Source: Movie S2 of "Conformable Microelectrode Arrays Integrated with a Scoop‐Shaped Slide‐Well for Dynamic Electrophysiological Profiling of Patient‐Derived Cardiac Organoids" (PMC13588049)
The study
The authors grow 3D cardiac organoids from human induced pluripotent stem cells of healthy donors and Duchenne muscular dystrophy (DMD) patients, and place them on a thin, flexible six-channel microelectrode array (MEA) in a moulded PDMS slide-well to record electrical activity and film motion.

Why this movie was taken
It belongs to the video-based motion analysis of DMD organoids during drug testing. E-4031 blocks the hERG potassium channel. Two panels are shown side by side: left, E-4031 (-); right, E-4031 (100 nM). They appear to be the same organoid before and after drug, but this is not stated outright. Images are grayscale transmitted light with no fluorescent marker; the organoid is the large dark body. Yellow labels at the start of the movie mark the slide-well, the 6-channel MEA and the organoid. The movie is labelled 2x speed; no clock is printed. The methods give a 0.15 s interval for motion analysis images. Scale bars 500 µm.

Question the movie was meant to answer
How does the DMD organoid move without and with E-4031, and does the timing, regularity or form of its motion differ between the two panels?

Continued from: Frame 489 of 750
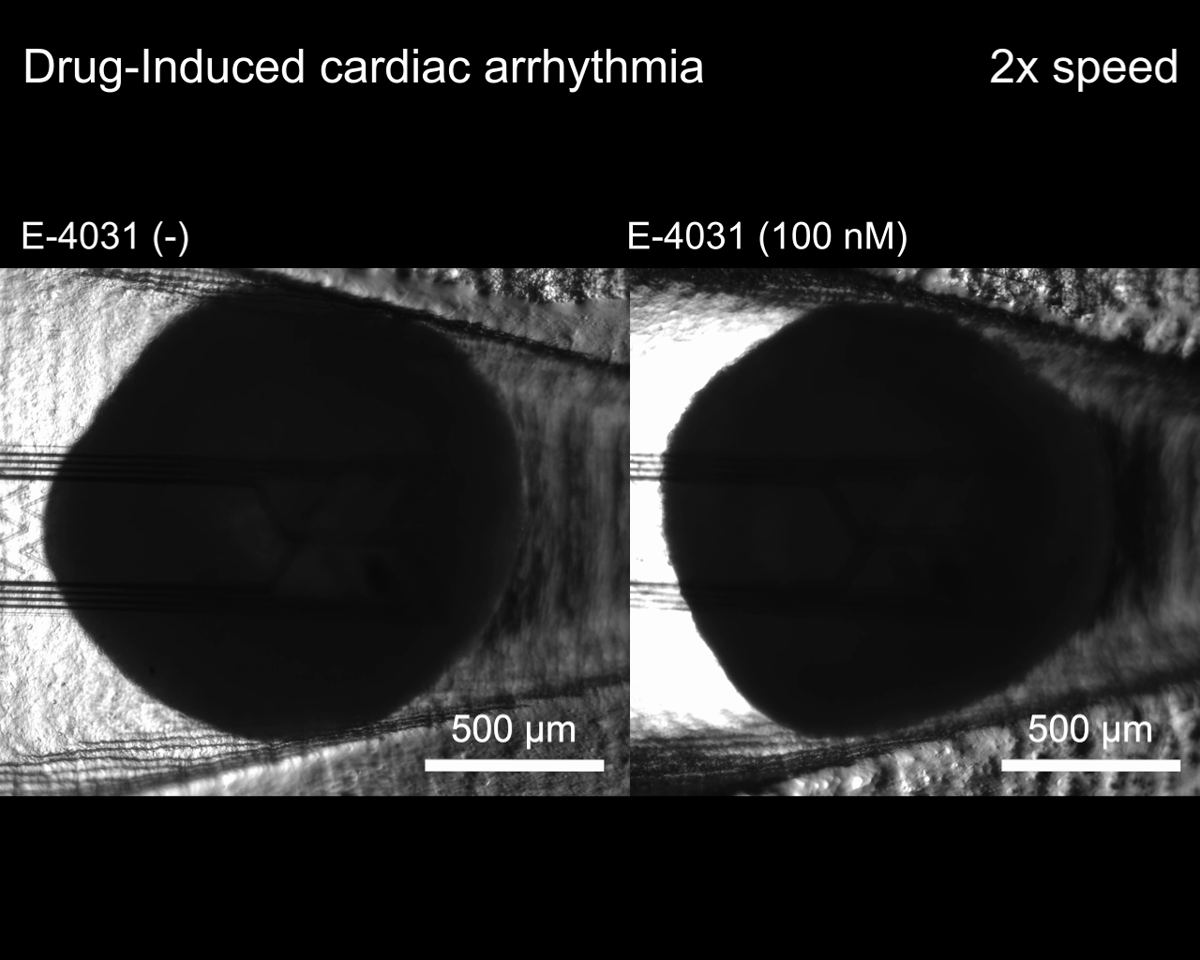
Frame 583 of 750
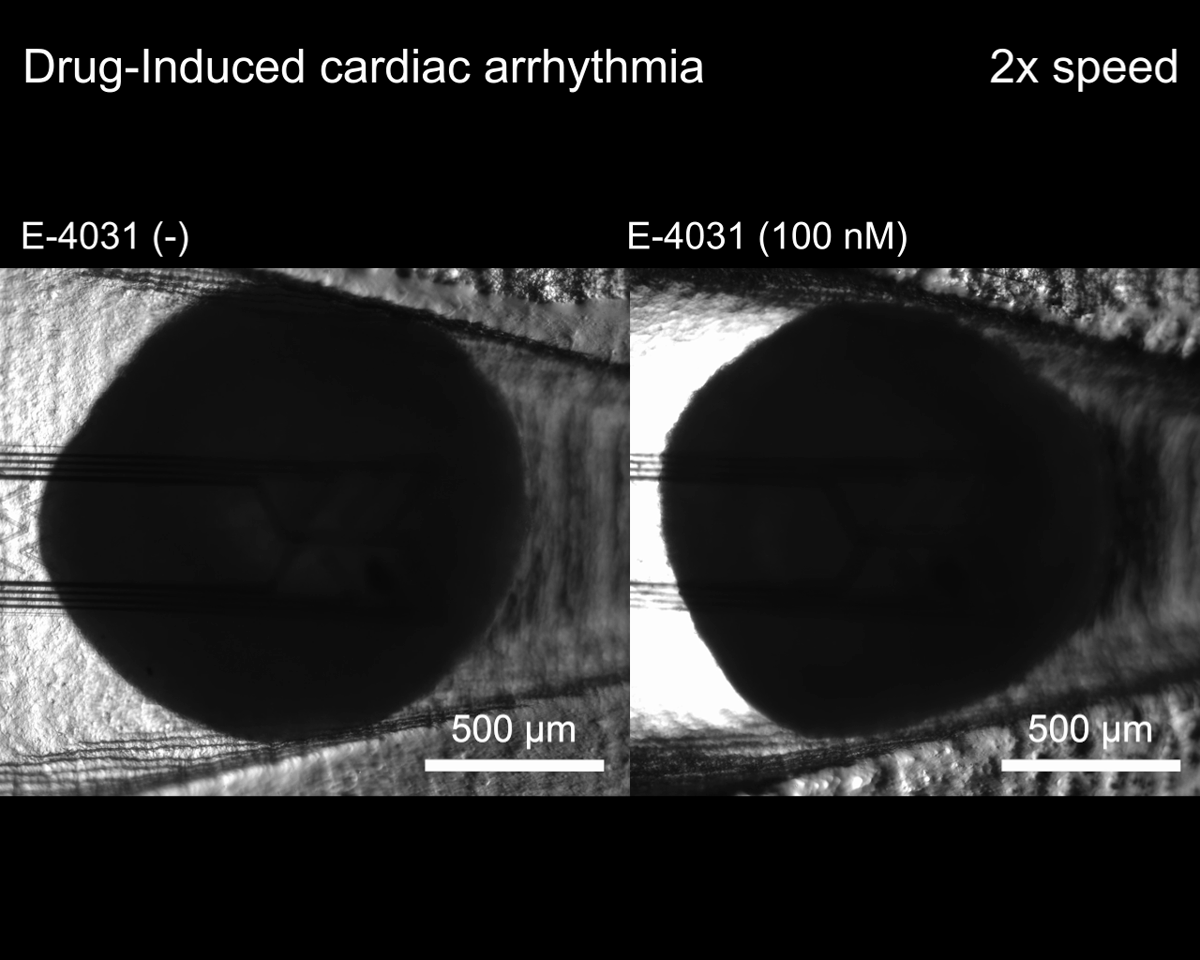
The untreated organoid finishes its third relaxation and rests. Its lead-side margin moves out by a further 10 to 15 µm, nearly all early in the interval, then holds its blunt profile while the film beyond the far end stays banded. As after the earlier beats, calcium has probably been cleared and the last crossbridges have detached. Only about 110 frames have passed since this beat began, well short of either earlier gap, so a quiet tissue is expected here.

The drug-exposed organoid completes the beat it had begun and contracts twice more, from about frames 519 and 549. Each time its margin moves in by about 11 µm and the film darkens, then releases, and it ends the interval relaxed and about to fire again. Gaps of about 35 and 30 frames keep the rhythm fast, with variation of a few frames. Each contraction lasts about 15 to 17 frames at half depth, much like an untreated one. The clear differences are therefore beat rate and smaller movement, not contractions held for longer.

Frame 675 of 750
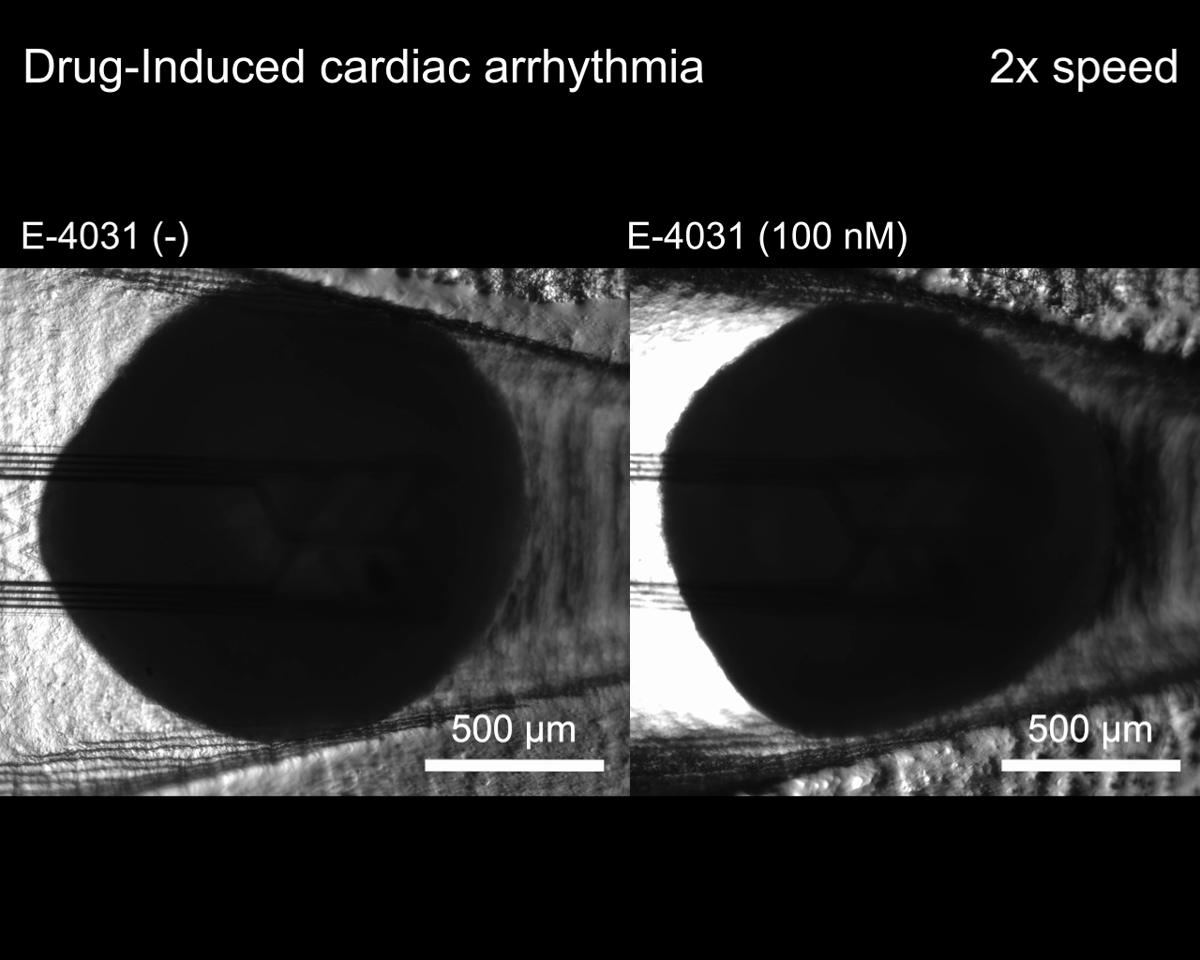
The untreated organoid stays in the rest that followed its third beat. Its lead-side margin keeps the blunt, relaxed profile, and the film beyond its far end stays banded. About 200 frames have passed since that beat began, already longer than the 190-frame gap before it but still short of the first gap of 218. Its pacing is therefore slow with modest variation, probably because pacemaker-like cells take slightly different times to reach threshold or to capture the whole tissue.

The drug-exposed organoid beats three times in the same span, from about frames 584, 616 and 651. Each contraction moves the lead-side margin in by 10 to 11 µm and darkens the film, then releases slowly. The last is most of the way released at the end. Gaps of about 32 to 36 frames continue the fast train, and beat size hardly changes from one to the next. Such steadiness fits a stable fast focus or a fixed re-entry path better than randomly timed afterdepolarisations.

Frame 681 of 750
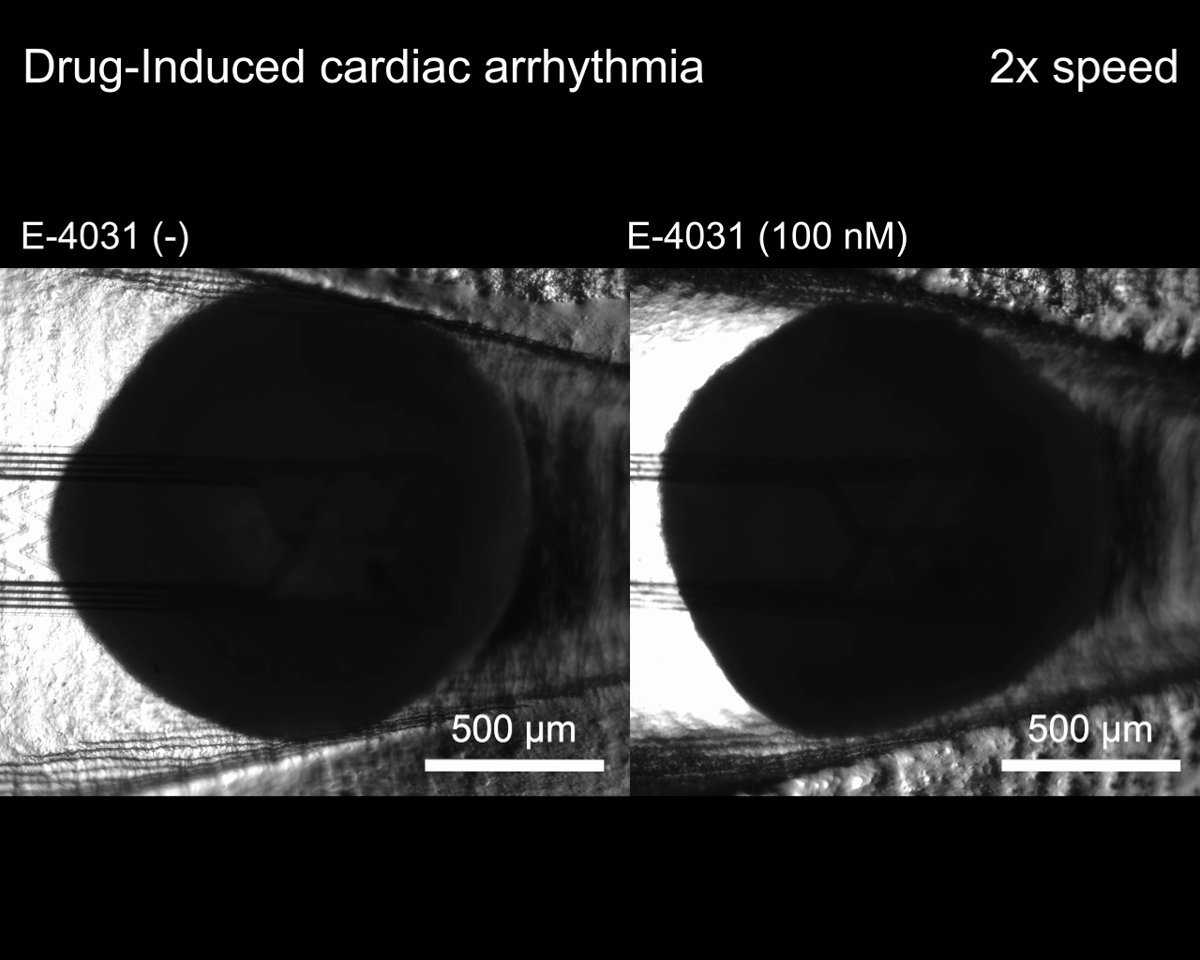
The untreated organoid fires its fourth beat. Its lead-side margin starts inward in the first frame and keeps going to the end, a total of about 30 µm, while the film beyond the far end turns from banded to dark. The far margin itself hardly moves. Size and form again match earlier beats, so a propagated action potential is probably releasing calcium across the coupled tissue much as before. This onset comes about 204 frames after the third, following gaps of 218 and 190. The rhythm is therefore slow but fairly regular.

The drug-exposed organoid is in the last part of a relaxation. The film beyond its far end lightens slightly and its lead-side margin moves out by about 2 µm, ending the beat that began near frame 651. Calcium clearance is probably almost complete just as the next activation falls due.

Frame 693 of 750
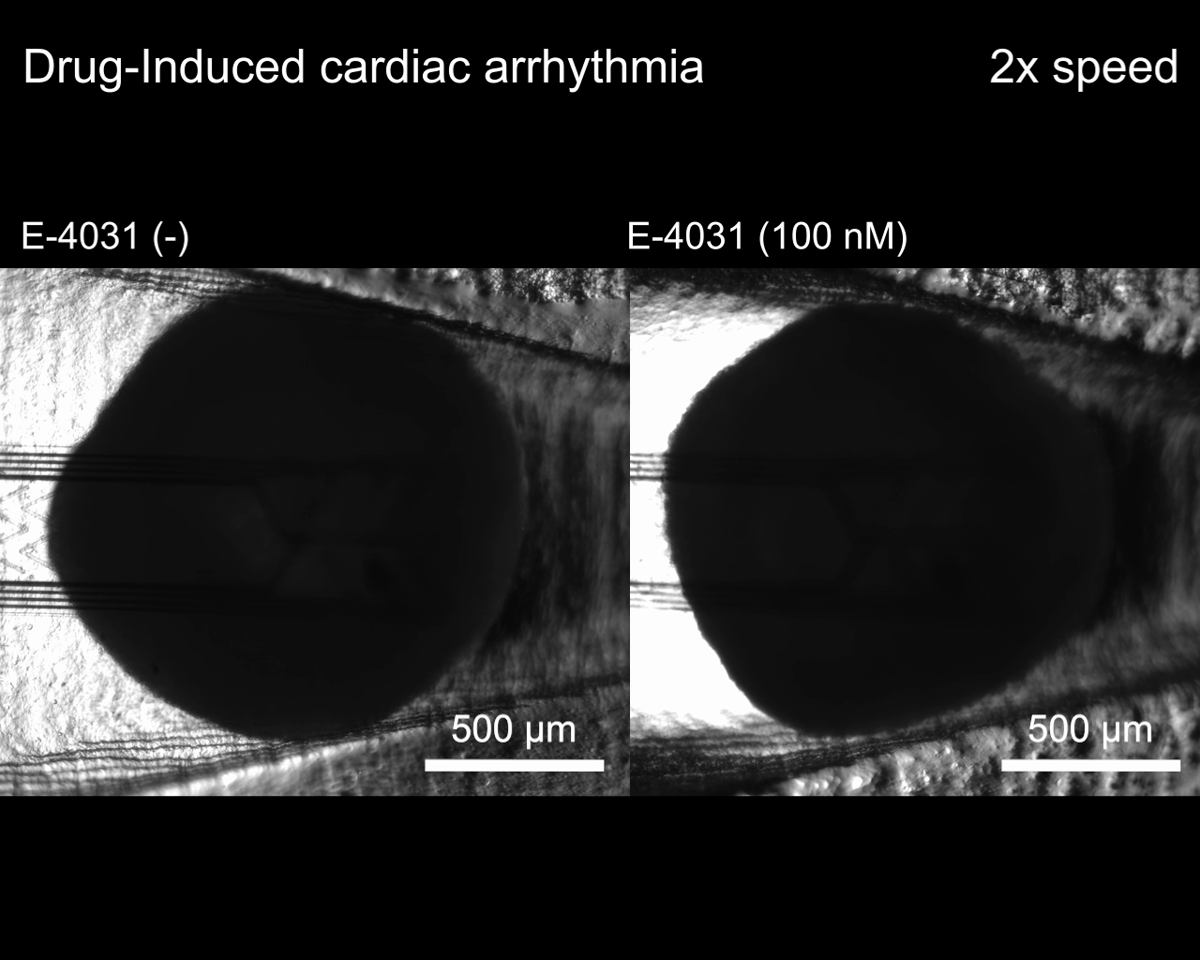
The untreated organoid draws in a little further, holds its fourth contraction until about frame 691, then starts to relax. Its lead-side margin, about 40 µm in from its resting place at the peak, has moved out by roughly 13 µm by the end, while the film beyond the far end begins to lighten. A flank speck is also on its way back, by about 8 µm. The lead-side tissue and the film are therefore releasing together.

The drug-exposed organoid fires again near frame 684, about 32 frames after its previous onset. Its lead-side margin moves in by 10 to 11 µm within about six frames and the film beyond its far end reaches its darkest. By the end the pull is only starting to ease. This is one more beat in a steady fast train, with shortening about as quick as in the untreated tissue but roughly a third of its extent.

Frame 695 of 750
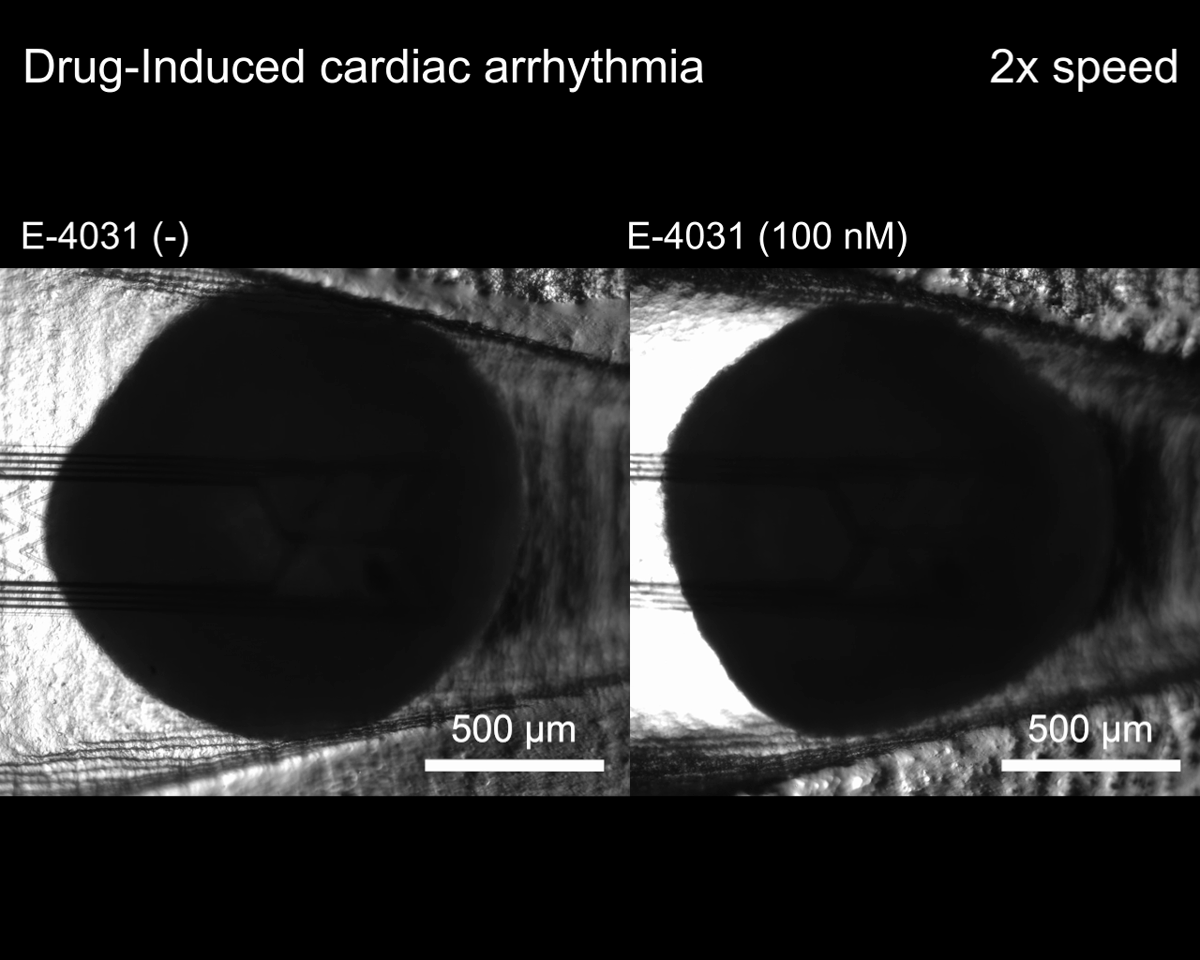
The untreated organoid continues the release of its fourth beat. Over these two frames the lead-side margin moves out by roughly 10 µm and starts to lose its pointed profile, and a dark speck on the flank shifts outward by about 7 µm while the leads stay put, so tissue is moving and not just the contrast at its edge. The film beyond the far end lightens over the same frames. Crossbridges are probably detaching as calcium falls, with recoil of film and tissue helping. By its half-released point this contraction has lasted about 17 frames, against about 12 for the first and 15 for the next two, so it may have lengthened a little over the recording even without drug.

The drug-exposed organoid begins to let go. The film beyond its far end lightens slightly and its margin moves out by about 2 µm, roughly ten frames after its contraction began, so there is no sign of an abnormally long hold.

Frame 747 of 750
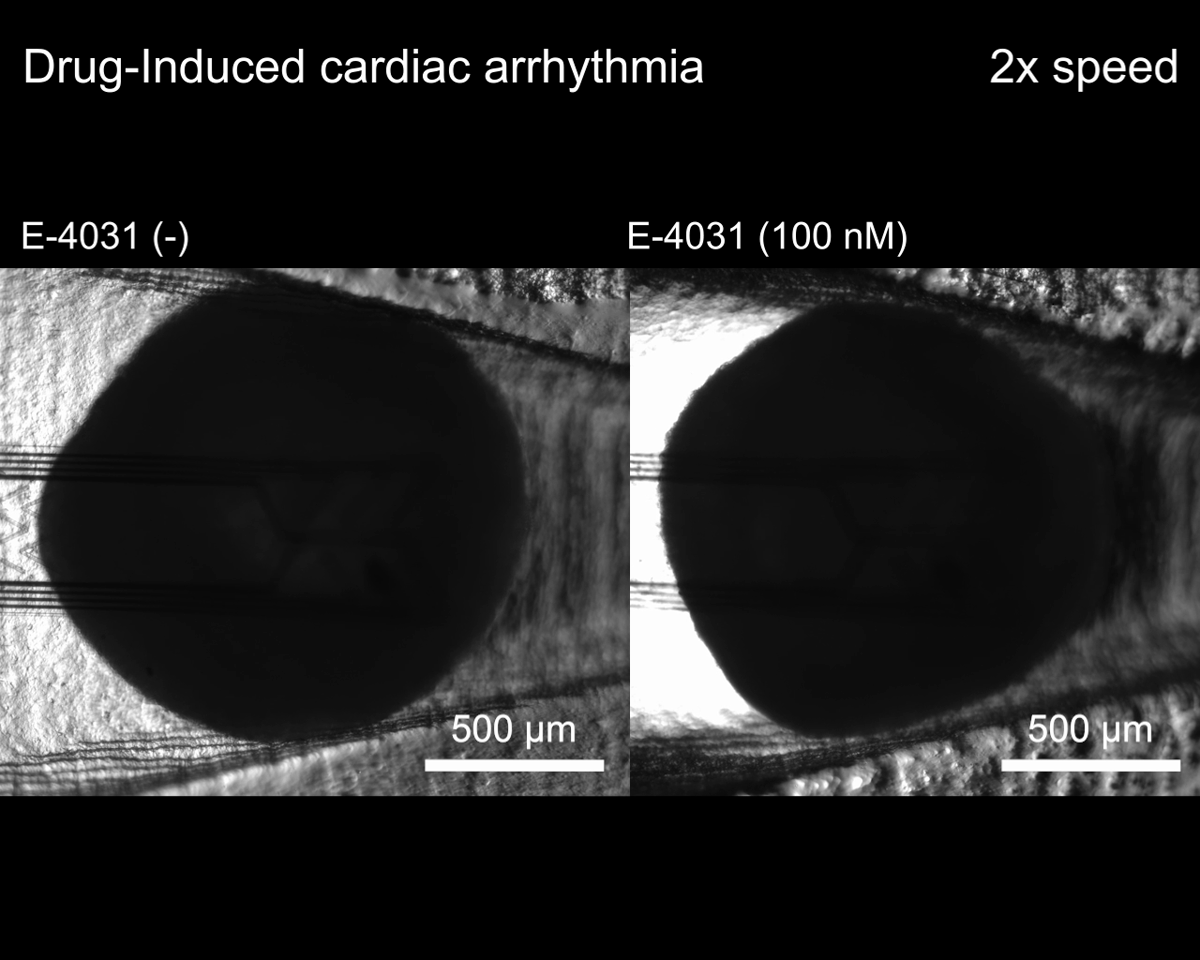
The untreated organoid completes its fourth relaxation and rests. Its lead-side margin moves out by about 20 µm, nearly all early in the interval, then holds its blunt profile while the film beyond the far end stays banded. As before, calcium has probably been cleared and crossbridges have detached.

The drug-exposed organoid completes its release by about frame 713, then contracts again from about 715. Its margin moves in by about 11 µm and the film is darkest near 725. Both then return gradually, and by the end the tissue is fully released and its film streaked. The darkness seen after frame 689 is therefore not one contraction held for some 50 frames but two separate beats about 31 frames apart. Each lasts about 13 to 18 frames at half depth, in the same range as the untreated beats. If IKr block is prolonging repolarisation, it is not evident as longer contraction at this fast rate.

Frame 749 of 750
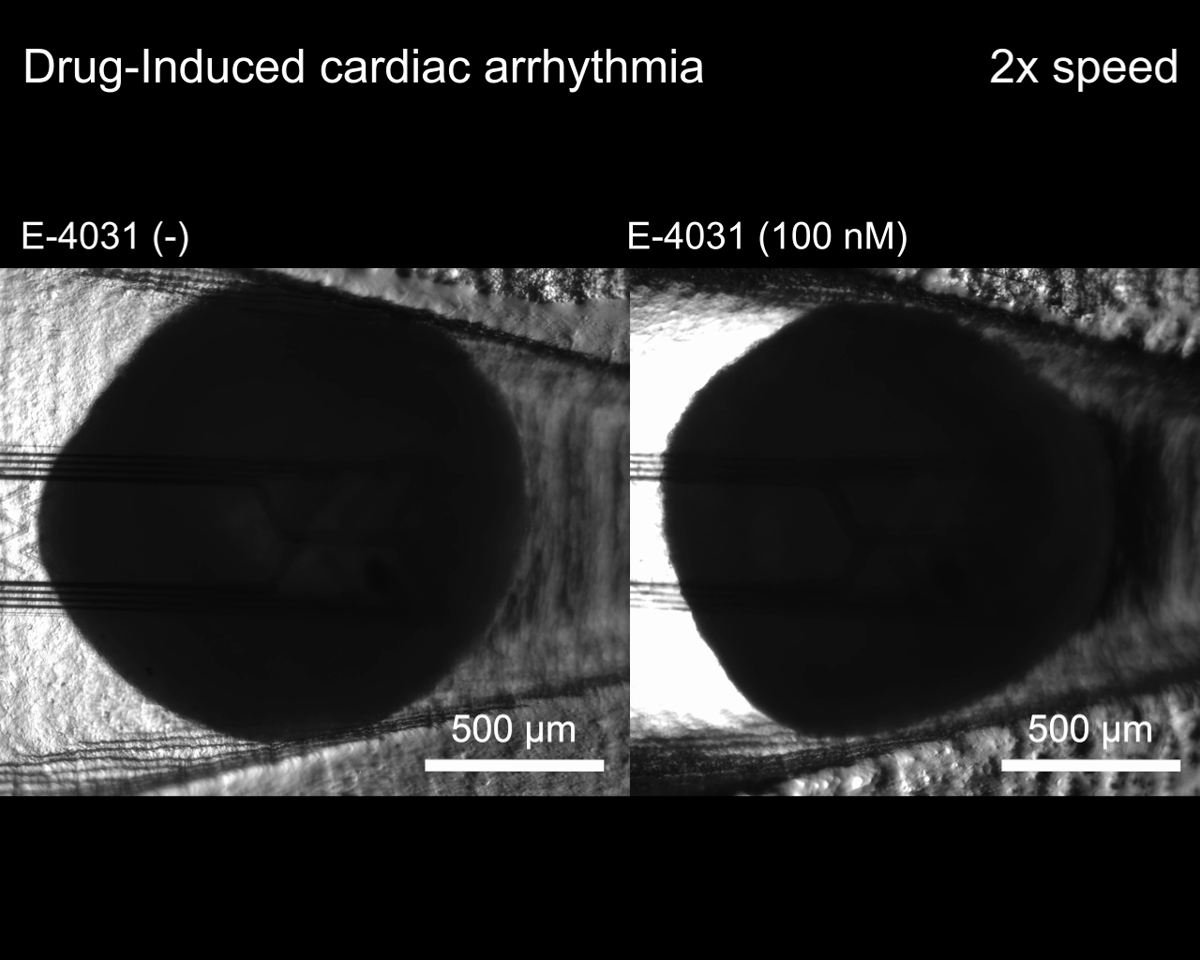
The drug-exposed organoid starts another contraction just as the movie ends. Its lead-side margin moves in by about 5 µm and the film beyond its far end turns from streaked to nearly uniformly dark, while the leads stay put. This onset comes about 33 frames after the last, right on the rhythm it has kept throughout, so it is the next beat rather than a premature pull. The cardiomyocytes have probably been activated again as soon as the tissue finished relaxing.

The untreated organoid stays relaxed. It has beaten four times, at gaps of about 190 to 218 frames, while the drug-exposed one has started 23 contractions at gaps of about 30 to 38. The contrast is therefore a rate some six times higher, with smaller movement and almost no rest. Tachyarrhythmia under IKr block fits this, as other 3D human cardiac tissue has shown with E-4031 [PMC5715012]. Motion alone cannot say whether it comes from a fast focus, repeated triggered beats or re-entry.

